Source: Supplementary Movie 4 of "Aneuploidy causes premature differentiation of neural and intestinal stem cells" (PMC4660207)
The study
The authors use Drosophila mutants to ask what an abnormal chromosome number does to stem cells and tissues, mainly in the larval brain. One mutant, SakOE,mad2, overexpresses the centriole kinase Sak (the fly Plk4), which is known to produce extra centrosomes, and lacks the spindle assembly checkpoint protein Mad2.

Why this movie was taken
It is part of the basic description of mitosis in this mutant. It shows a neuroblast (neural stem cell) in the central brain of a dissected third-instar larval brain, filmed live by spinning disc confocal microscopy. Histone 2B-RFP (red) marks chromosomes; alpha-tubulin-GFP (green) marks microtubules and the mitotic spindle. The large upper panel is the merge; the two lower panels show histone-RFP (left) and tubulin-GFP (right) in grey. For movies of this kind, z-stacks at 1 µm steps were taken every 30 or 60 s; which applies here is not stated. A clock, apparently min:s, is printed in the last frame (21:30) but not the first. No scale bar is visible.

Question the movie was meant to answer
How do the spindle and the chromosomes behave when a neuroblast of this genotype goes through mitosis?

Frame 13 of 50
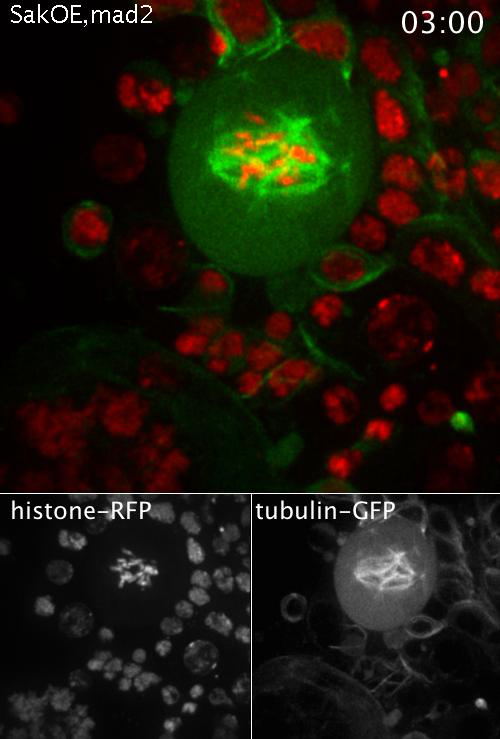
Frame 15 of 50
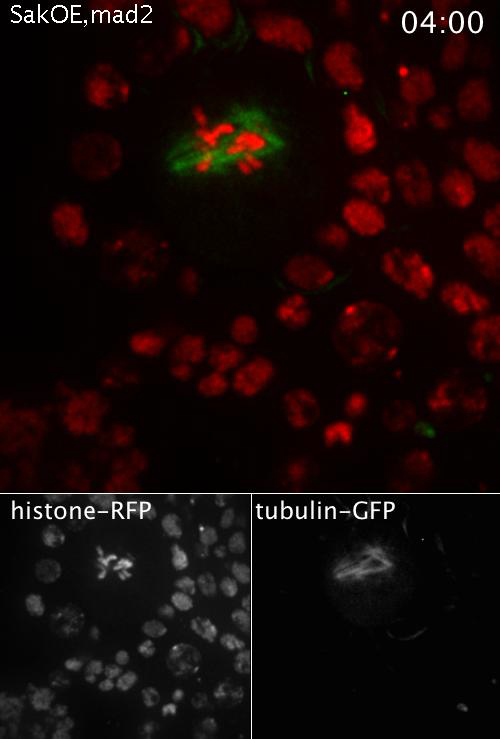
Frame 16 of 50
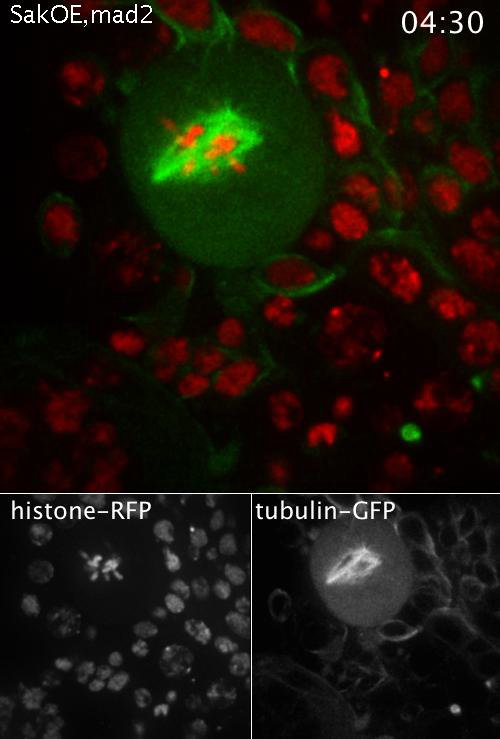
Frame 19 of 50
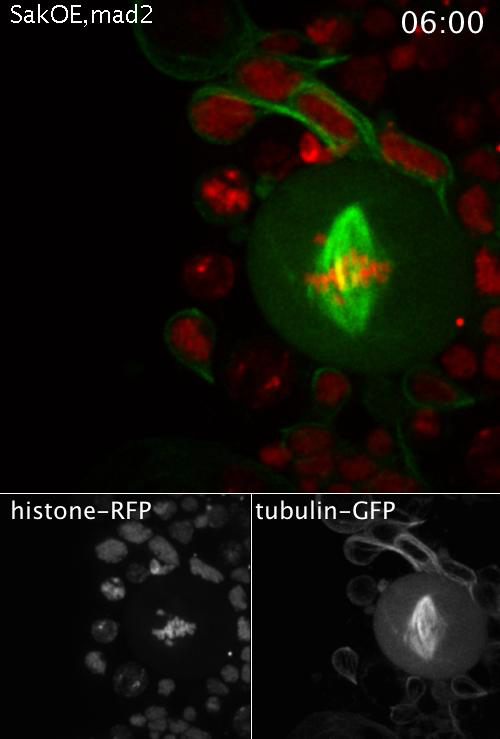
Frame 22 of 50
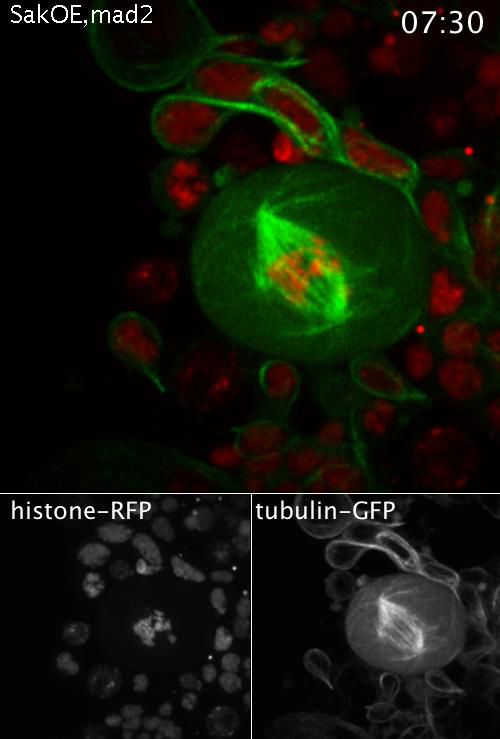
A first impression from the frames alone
The spindle turns the same way by more than a quarter turn, so a particular pole seems to be sent to each daughter. From the pole positions, the long axis turns steadily in one direction by roughly 110-120 degrees between 03:00 and 07:30. A spindle with interchangeable poles never needs to turn more than 90 degrees to reach an axis. Followed through the shown frames, the end that focused first (by 04:00) appears to become the small-daughter pole, and the end that stayed split longer becomes the neuroblast pole. Wild-type neuroblasts are known to keep distinct apical and basal centrosomes. Here that identity may survive clustering of a dozen asters, with the apical-type asters steering a late correction. Whole-cell rotation or overshoot are alternatives.

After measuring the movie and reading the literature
One spindle turns over 90 degrees before division
In one fly neural stem cell with many extra centrosomes, the two ends of the spindle swung more than a quarter turn in one direction, as seen in the flat image, before an unequal division; whether the cell was choosing which end goes to which daughter could not be tested.

Pole choice could not be tested: the movie has no 3D data and no polarity, cortex or centriole marker. What follows concerns one cell.

A neuroblast lines up its spindle with a polarity axis so that one end serves the stem cell and the other a small daughter. Here a lattice with many asters collapses into two poles around 03:30-04:00, and the pole axis then swings one way until anaphase.

In 1 of 1 tracked spindle the 2D swing exceeds 90 degrees: 106-128 by mask moments and 96-107 by hand-placed tips, depending on the starting frame. Surrounding tissue turns by about 5 degrees or less. At frame 18-19 the view is refocused and registration fails; two landmark nuclei keep their bearings to within a degree, so orientation is preserved, though elapsed time there is unverified. Followed through it, the lower-left end goes to the small daughter.

Several measurements weaken the original reading. The neuroblast-bound end was about twice as wide in frames 15-16, but the difference fades at 18, vanishes with the refocus and then reverses; its tubulin excess is also lost by frame 23. The chromosome mass did not turn while the spindle axis turned about 53 degrees in frames 14-18. That may be congression, or poles rearranging around still chromosomes; it also argues against the whole cell rotating. In 3D, a longer spindle with same-sign tilts would bring the turn to 77-97 degrees.

None of the five other movies shows such a turn: wild type is steady and SakOE moves about 20 degrees before anaphase, while one SakOE,mad2 movie is tripolar and another poorly measurable. So 1 of 3 SakOE,mad2 movies shows it, and only that one was well measured.

Even a true turn over 90 degrees would not show pole identity. Chance torque, momentum from coalescence or more asters at one end would look the same. Ordinary reorientation, direction unexplained, is the best account.

The source paper uses the movie for lagging chromosomes, and Fig. 1e skips the turn. Fig. 7d reports mispositioned spindles, and Methods guard against 'possible rotation during early mitotic stages'. The nearest opened paper, PMC7433902, already reports and plots large neuroblast spindle rotation and realignment when centrosome asymmetry is disturbed. Left as new is a single extra-centrosome example with a 2D turn over 90 degrees.

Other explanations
(1) Poles rearrange or coalesce around fairly still chromosomes instead of the spindle turning as a body (about 10%). For: chromosome mass axis stays at 164-177 in frames 14-18; slow turning already in the lattice. Against: turning is fastest after bipolarity, and a plate perpendicular to the spindle then turns with it in 19-21 (11, 18, 23) though less than the spindle does.
(2) Surviving apical-type centrosome identity chooses the pole (about 8%). For: the farther end, about 106 degrees away at frame 16, went to the neuroblast side although the nearer was about 74 away. Against: n=1, no marker, 0 of 5 other movies; by simple 2D reasoning about half of random starts would give over 90 under fixed identity, and chance initial torque gives the same picture.
(3) Tilt makes an under-90 turn look larger, or poles swapped at the refocus (about 5%). Needs length of about 140 px or more and same-sign tilts, or a 155-degree step.
(4) Whole cell turning in a still niche (about 2%). Chromosome mass did not turn with the spindle in frames 14-18, which speaks against it; no cortical landmark.
Overshoot is not supported.

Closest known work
Nearest, opened: PMC7433902. Neuroblasts with both interphase centrosomes active show spindle misorientation in early metaphase, large spindle rotation (plotted, n=37 versus 26 controls), then realignment and normal asymmetric division; bld10 mutants are said to do the same. Same: late realignment after centrosome asymmetry is disturbed. Different: two centrosomes, not many clustered asters. Left as new: one example in an extra-centrosome cell with a 2D turn over 90 degrees; I did not view their rotation plots, so they may include turns that large. Also opened: PMC9485224, fused cells whose dual or X spindles merge or close their angle by metaphase; PMC6138640, spindles align properly to displaced apical crescents. Abstract only: PMC2719800, multipolar pole coalescence. Not opened: Rebollo 2007 on unequal centrosomes (seen as a citation) and the SakOE paper cited as ref. 12 of the source.

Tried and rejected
Tissue rotation: rejected within about 5 degrees. Registration across 18->19: no valid answer. Chromosome mass as an independent readout of rotation: it disagreed with the spindle in frames 14-18 and is reported as evidence against rigid rotation. Automatic masks in other movies fail in SakOE anaphase and much of the cytokinesis-defect movie, so those values are not used. Cell-outline fit at frame 22 is poor (elongating cell). Pole width as proof of lasting pole difference: rejected, it reverses after the refocus.

